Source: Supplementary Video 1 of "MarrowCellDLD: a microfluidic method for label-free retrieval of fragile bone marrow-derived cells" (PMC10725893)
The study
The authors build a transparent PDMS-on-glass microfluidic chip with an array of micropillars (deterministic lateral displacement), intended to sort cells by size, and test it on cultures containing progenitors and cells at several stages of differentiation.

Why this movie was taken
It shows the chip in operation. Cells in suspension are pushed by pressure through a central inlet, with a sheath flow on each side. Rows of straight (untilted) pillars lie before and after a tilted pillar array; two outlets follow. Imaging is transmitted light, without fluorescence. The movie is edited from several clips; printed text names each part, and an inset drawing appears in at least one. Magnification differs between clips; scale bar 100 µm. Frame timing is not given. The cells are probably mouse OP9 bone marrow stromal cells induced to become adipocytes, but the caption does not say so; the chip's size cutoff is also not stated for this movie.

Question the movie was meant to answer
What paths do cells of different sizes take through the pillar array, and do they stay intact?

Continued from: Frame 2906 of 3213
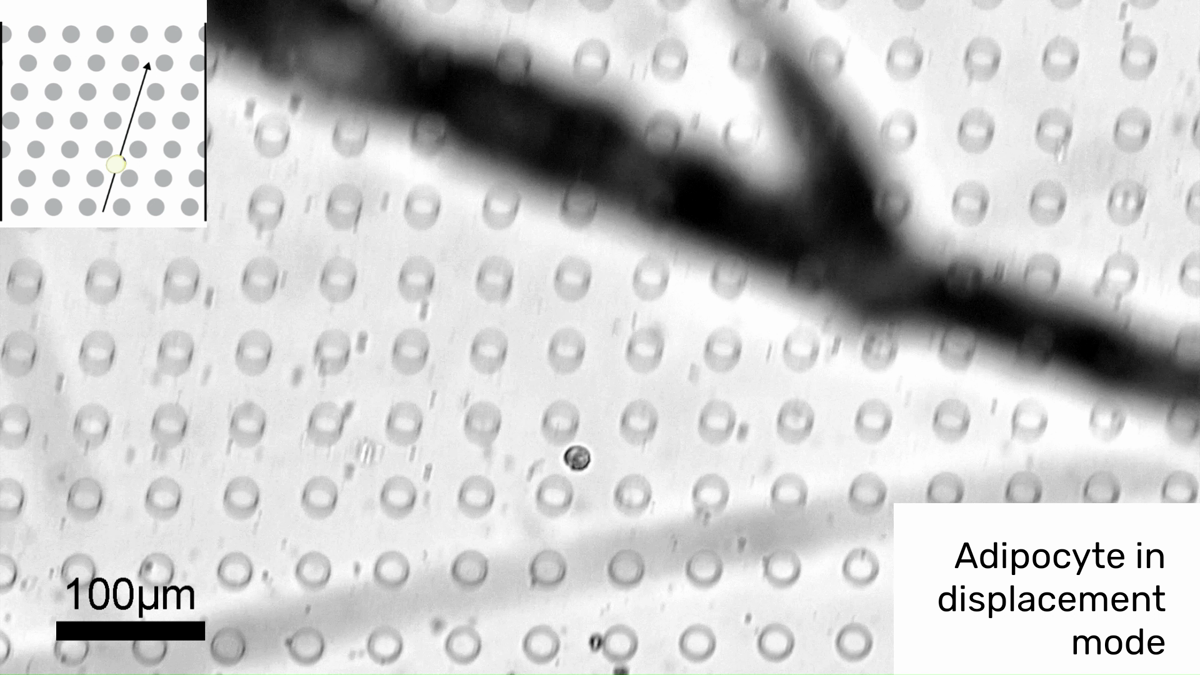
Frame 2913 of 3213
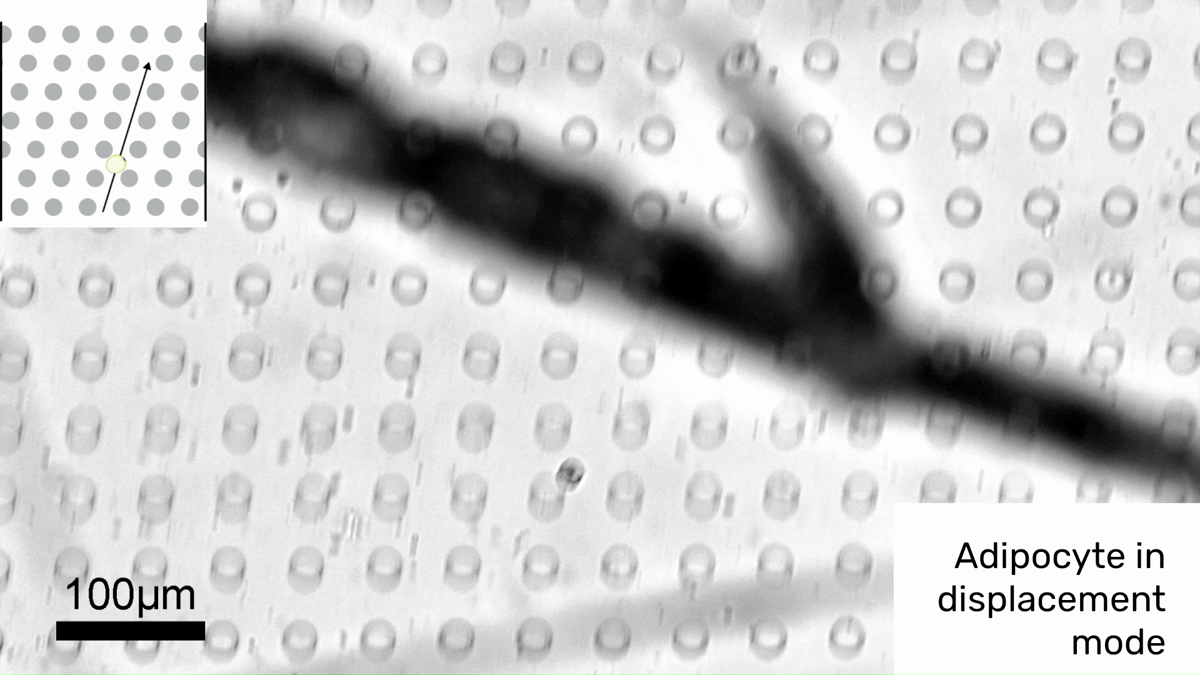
The adipocyte slips past one more pillar without changing lanes, so this short step continues the displacement already under way. Against debris fixed to the array, it advances about 40 µm, roughly four-fifths of a row, and shifts about 3 µm sideways, close to what the tilt would give, though that is near the measuring error. It starts tucked just upstream of a pillar and ends against that pillar's downstream shoulder, on the side toward which the tilt pushes. To get there it must have been turned out around that flank and then drawn back by streamlines converging behind the pillar; the outward swing is inferred, because the closest passage is not seen.

The cell remains one granular body. Its rim is less crisp while the pillars around it are smeared, so blur explains its slightly drawn-out shape better than deformation does. No fragments trail behind it, but this frame adds little about membrane integrity.

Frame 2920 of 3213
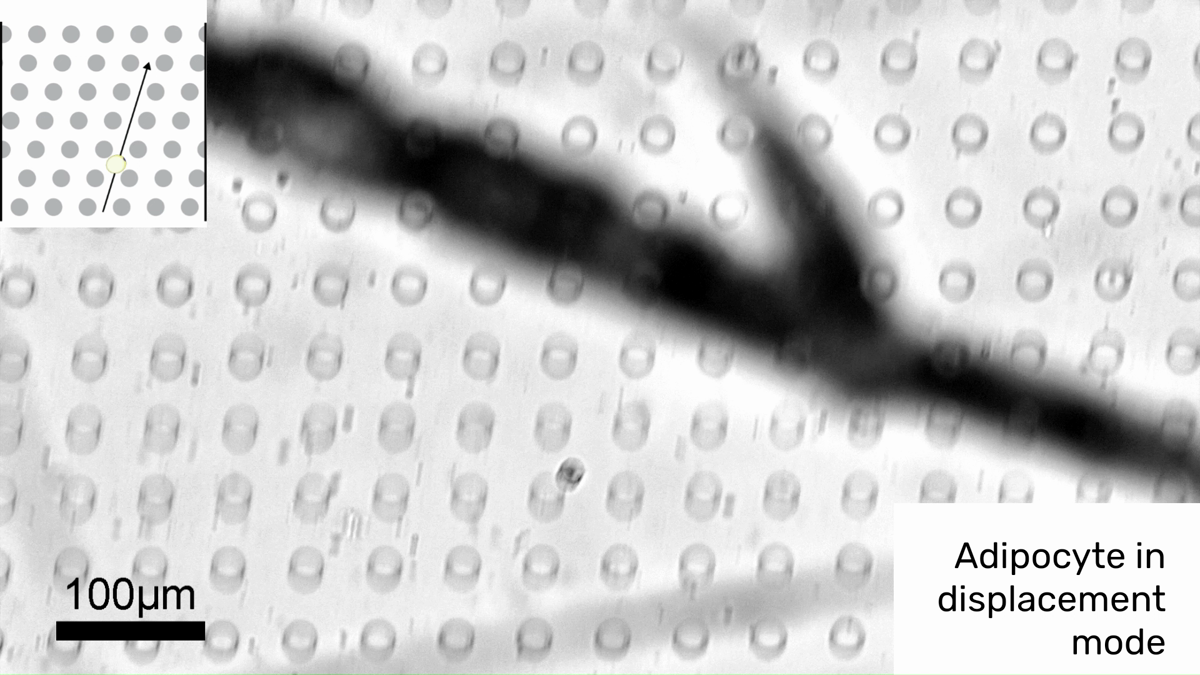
The adipocyte makes no progress over this interval because the same image is repeated, as elsewhere in this clip: the surrounding pillars and debris keep exactly the same motion smear. This does not mean the cell has lodged against the pillar's shoulder, and it adds nothing about adhesion or how well the membrane tolerates contact. The case for displacement rests on the repeated same-side passages already seen. If that holds, the cell should be turned outward again by the next pillar in its lane, because its radius of about 9 µm probably keeps its centre beyond the thin stream that slips around the other side.

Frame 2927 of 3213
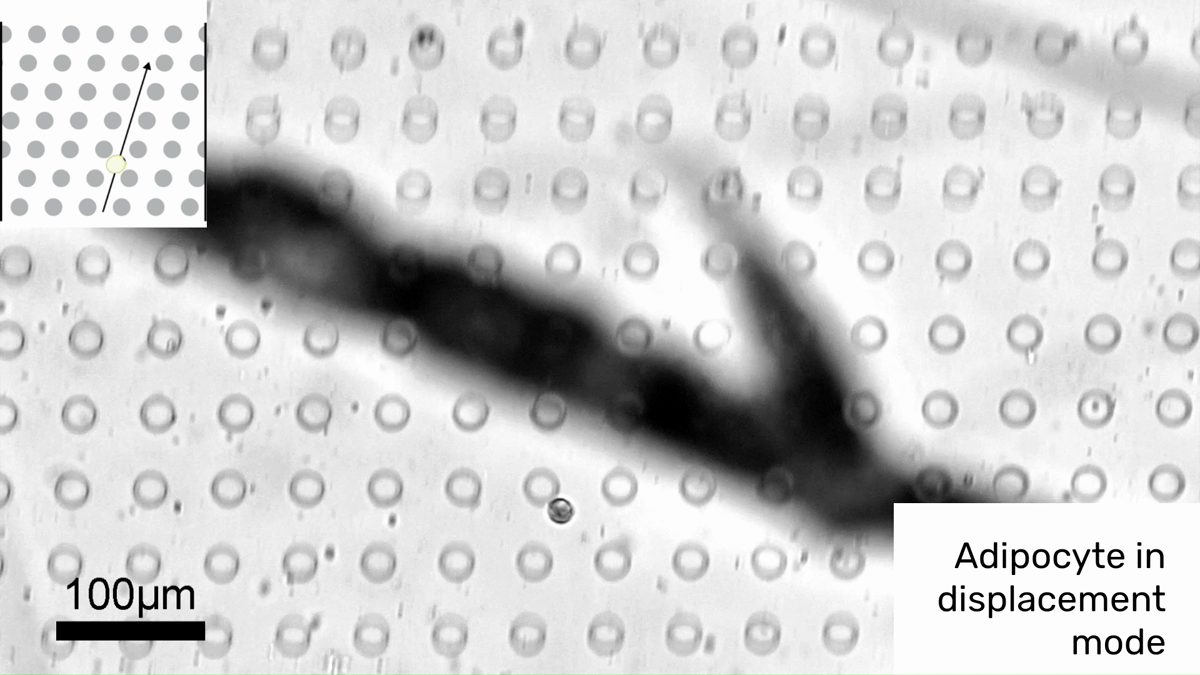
The adipocyte is carried on and turned outward by the next pillar in its lane, completing the bump I predicted. Against pillars with recognisable marks, it advances about 67 µm, roughly one and a third rows, and shifts about 6 µm sideways, matching the tilt. Partway through it lies directly at a pillar's flank, on the side toward which the tilt pushes, so the outward swing I had to infer at the last pillar is seen here. It then tucks in just upstream of the following pillar, ready for another bump. At the flank its centre sits about 8–9 µm from the wall, probably just outside the stream that slips around the other side.

The onward movement confirms that the cell was not lodged. The movie advances in repeated images, so playback gives no flow speed.

The cell is sharp and round even when touching the pillar, about 18 µm wide, with a continuous rim and no fragments: this contact causes no visible lasting deformation or rupture.

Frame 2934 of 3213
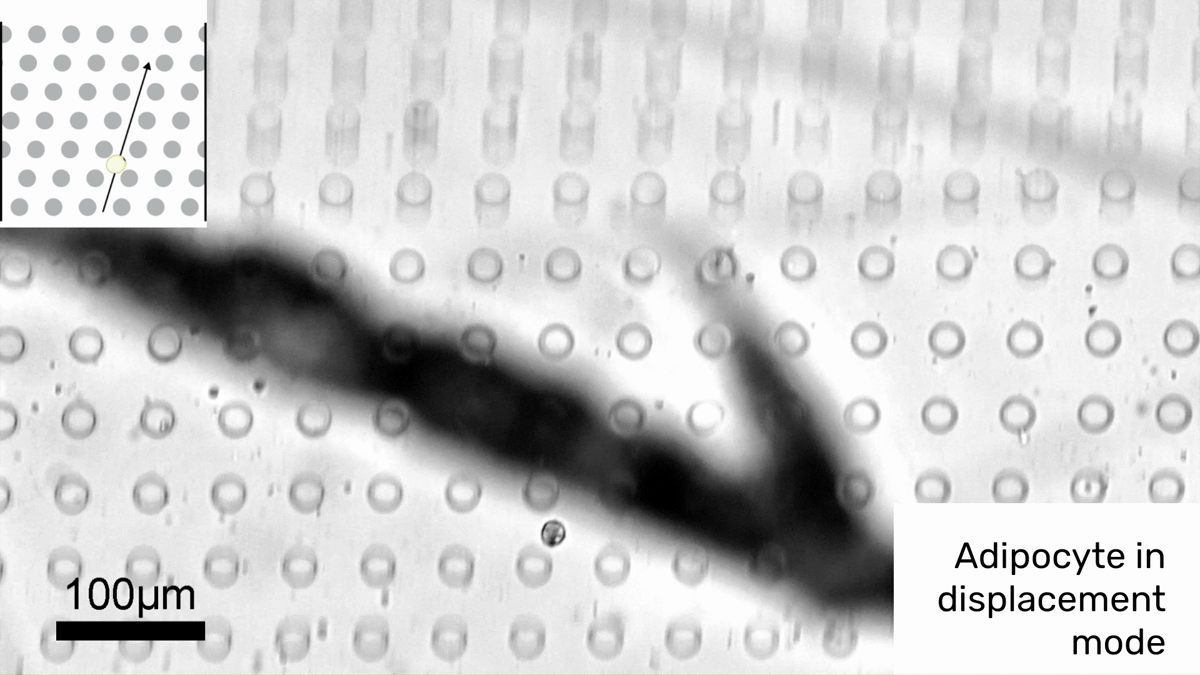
The adipocyte clears one more pillar on the bumping side, and this step shows that displacement is a swing out and back, not a steady sideways drift. Against marked pillars, it advances about 39 µm, three-quarters of a row, with almost no net sideways shift. It starts in contact just upstream of a pillar and ends just downstream, off the wall and about equally far to the side toward which the tilt pushes. Rounding that flank would have required its centre to move about 8 µm farther out, then return as streamlines converged behind the pillar; the outermost point is not seen. The next pillar is offset by the tilt and already lies partly in its path, so another bump is set up and the cell stays in its lane.

Its granular interior now looks patchier, perhaps because shear near the wall rotated the cell, though a focus change could do the same. It remains nearly round, about 17–18 µm wide, with a continuous rim and no fragments.

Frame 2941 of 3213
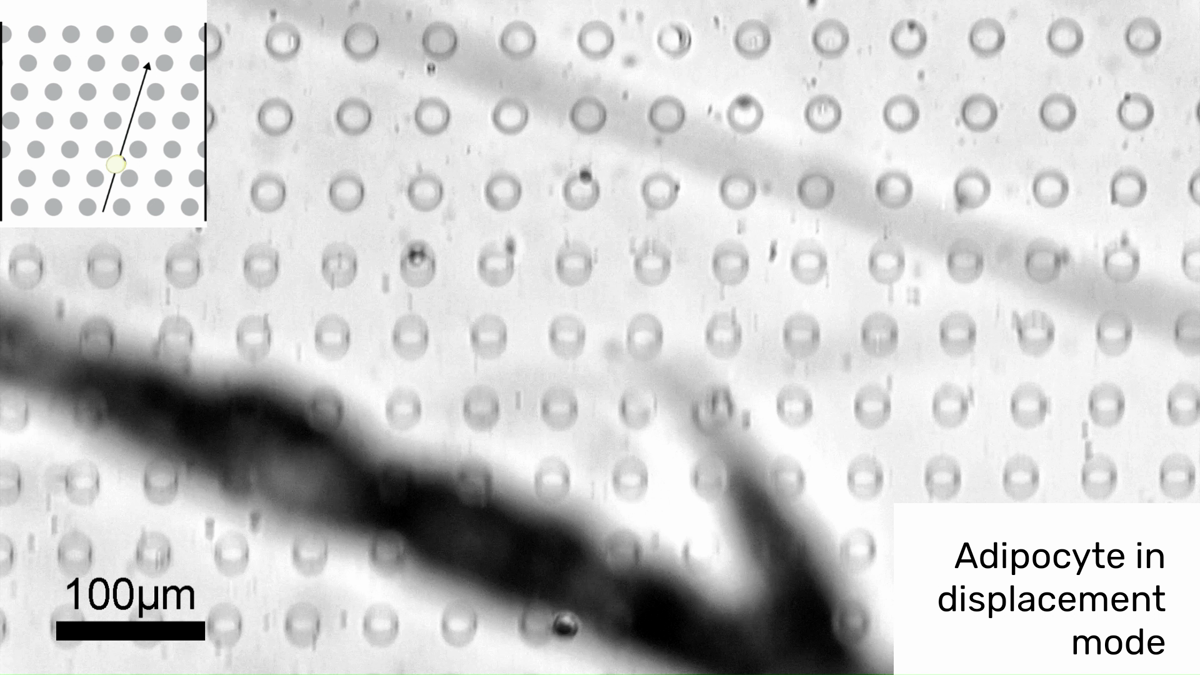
The next pillar turns the adipocyte outward, which is the bump set up at the end of the previous step, and this time the outermost phase is captured. Against debris fixed to the array, the cell advances only about 30 µm, roughly six-tenths of a row, but swings about 12 µm sideways toward the tilt, several times the 3 µm the tilt alone would give. It started just upstream of this pillar and now lies directly at its flank, its centre about 8 µm from the wall, essentially its own radius given the measuring error. Streamlines bending around the pillar would carry any cell outward; contact probably matters by keeping this one's centre too far out to rejoin the stream behind the pillar. Most of the swing should reverse past the flank.

The cell remains a single compact body with no visible fragments, but the out-of-focus strand now shadows it, so its darker, less granular interior says nothing about its condition.

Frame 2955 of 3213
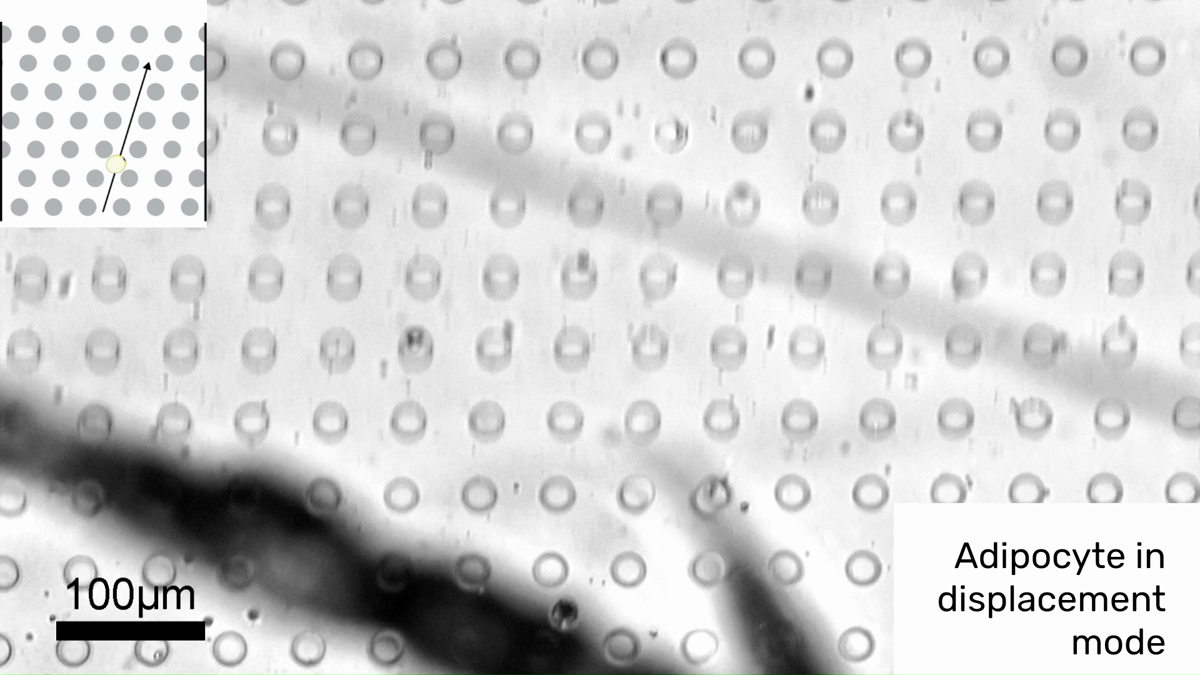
The adipocyte passes another pillar without leaving its lane, and the outward swing just seen is largely undone relative to the pillars. Against debris fixed to the array, it advances about 75 µm, nearly one and a half rows, with almost no net sideways shift, although the tilt over that distance is about 7 µm. It was pressed to one pillar's flank; now it lies in open space beyond the next pillar, still on the side toward which the tilt pushes. That passage itself is not seen. Converging streamlines behind pillars probably drew it back inward. Taken with the previous step, it moved about 12 µm sideways over two rows, close to the tilt's 10 µm, so the average path follows the pillars even though single steps do not.

Its centre is nearly in line with the outer edge of the next pillar, so another bump is due. The cell remains compact, about 17 µm wide, with no visible fragments. The last part of this interval is a held image and adds nothing.

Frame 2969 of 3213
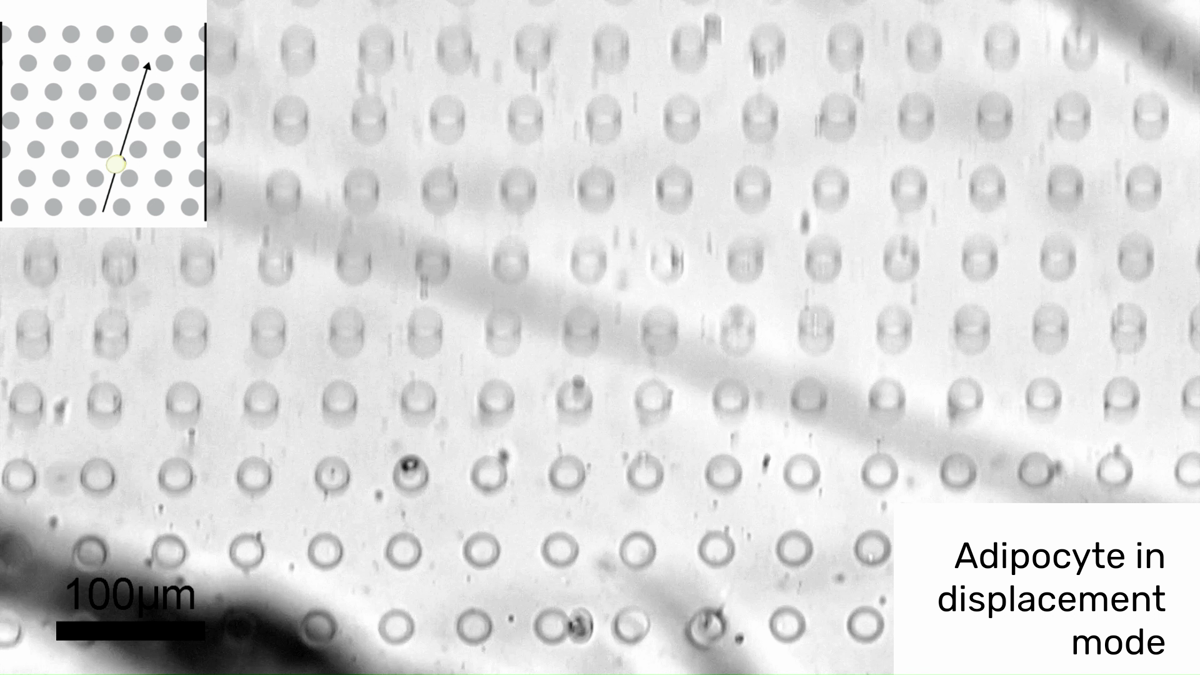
Two consecutive pillars now turn the adipocyte outward on the same side, so displacement can be followed bump by bump. Against debris fixed to the array, the cell advances about 80 µm, just over one and a half rows, and shifts about 12 µm toward the tilt. It first swings about 8 µm as it leaves open space for the flank of the pillar due to bump it, slightly downstream of that pillar's widest point. It then travels about 40 µm to the same flank of the next pillar, shifting about 4 µm, close to the 5 µm tilt per row. Comparing similar positions removes most of the swing in and out, leaving the drift that accumulates row by row.

At the first flank the cell is round, about 18 µm wide and continuous-rimmed. At the second it looks slightly elongated along the flow, probably because it blurs while the pillars are sharp, though mild compression is possible; its rim merges with the pillar's edge. No fragments are seen leaving it. Part of the interval is a held image.

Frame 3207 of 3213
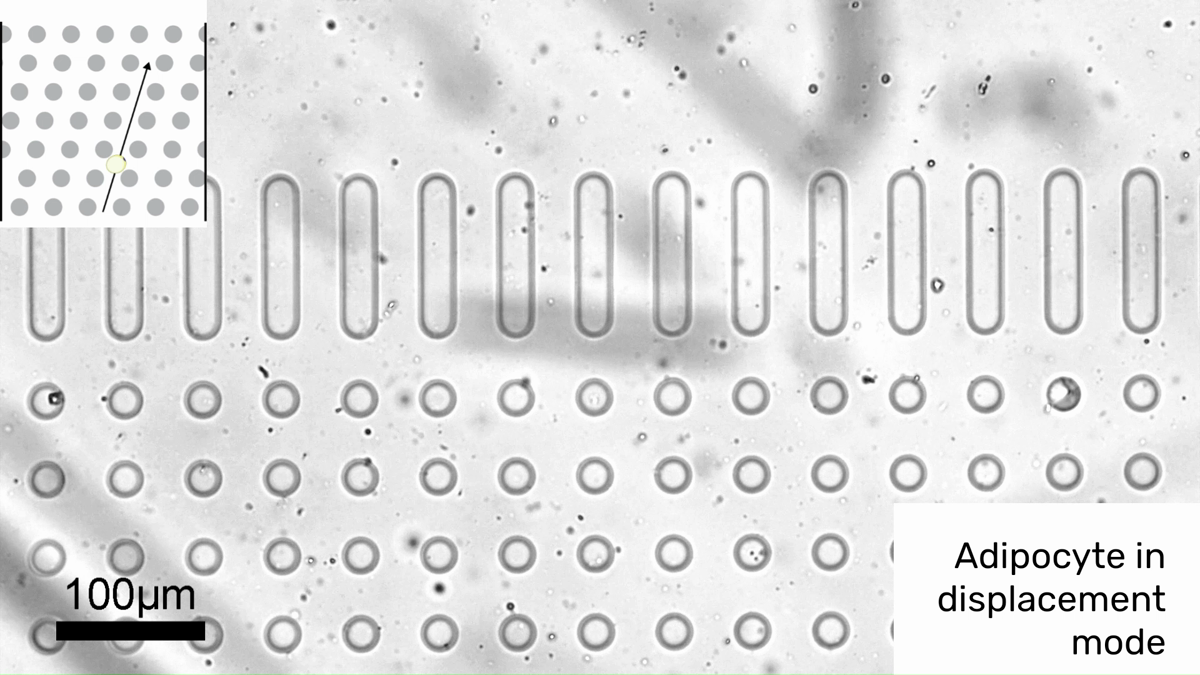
The adipocyte finishes the displacement region and leaves through the elongated posts as an intact body. It first drops out of view for about 300 µm of travel; a matching cell then reappears in the expected lane and at the expected pace, so it is probably the same one. Now the array stands still while the cell crosses it, giving the cleanest view of displacement: over about 375 µm, some seven rows, it passes every pillar of one column on the side toward which the tilt pushes, swinging out at each flank and tucking in between, and ends about 40 µm sideways, almost exactly what the tilt gives. It never changes lane.

A round, granular body of about 18–19 µm, again probably this cell, then moves mid-lane through circular rows aligned with the flow, where nothing should bump it further. It meets the end of a post, is seen inside the gap beside it as a smear, and emerges beyond as a compact body that drifts away sideways and leaves view. The gap of about 26 µm admits it without squeezing. No fragments remain at the posts, which argues against gross rupture, but viability remains untested and the outlet it reaches is not shown.

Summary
Rounded, suspended cells travel with laminar flow, and their diameter decides whether pillars redirect them. A small cell's centre should stay in the thin stream that slips around each pillar, whereas a large cell's centre should be held outside it and bumped along the tilt. From the geometry I estimate a cutoff near 13 µm.

Real times are unknown, so I give frame numbers. At frame 1, cells of about 20–30 µm leave the inlet; over that clip cells spread over about four lanes. From about 1800 to 2570, a labelled progenitor about 12–13 µm wide holds a nearly straight course and crosses one tilted column after another. From 2577, a labelled adipocyte about 18 µm wide first runs straight until a pillar blocks and turns it (about 2599–2605). It then keeps to one lane, swinging out and back at each pillar while drifting with the tilt (2605–3109). By 3199 a cell that is probably the same one has passed between the elongated posts and left view.

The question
The movie shows both paths. The progenitor zigzags: about fifteen column crossings, all in the same direction, can be followed, and two occur while the array stands still (2167–2185 and 2275–2281). The adipocyte is displaced: about 33 rows between 2640 and 2906 and seven more past a fixed array (3037–3109) pass without a lane change, and in the latter it moves about 40 µm sideways over 375 µm, matching the tilt. Each cell drops out of view at least once, so identity across those gaps is probable rather than certain. With one tracked cell per type, size is confounded with cell type. The progenitor lies almost at the estimated cutoff, so stiffness may matter as well as size.

Both cells stay single and compact, with continuous rims wherever sharp and no visible fragments, so gross rupture is unlikely. Viability is untested, and the outlets reached are not shown.

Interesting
Two touching cells at the inlet (889–943) stall against a pillar, then roll around it and move on still paired. They probably adhere to each other, and two adhering progenitors could behave as one large particle and enter the adipocyte stream. Nuclear staining and doublet counts at each outlet would test it.

The adipocyte's granular interior changes pattern between 2906 and 2934 while its outline stays round. Wall shear may rotate the cell, exposing it to repeated membrane stress from different sides. Confidence is low, since focus could explain it. High-speed imaging of stained lipid droplets would separate rotation from focus, and a dye-exclusion assay before and after passage would test for damage.

Small particles are plentiful around the outlet posts at 3207. Some could be lipid droplets or membrane fragments from cells ruptured earlier, perhaps during harvest, though medium debris is equally possible and none was seen leaving a tracked cell. Lipid and membrane dyes, a cell-free control run, and released lactate dehydrogenase measured before and after the chip would show their source.

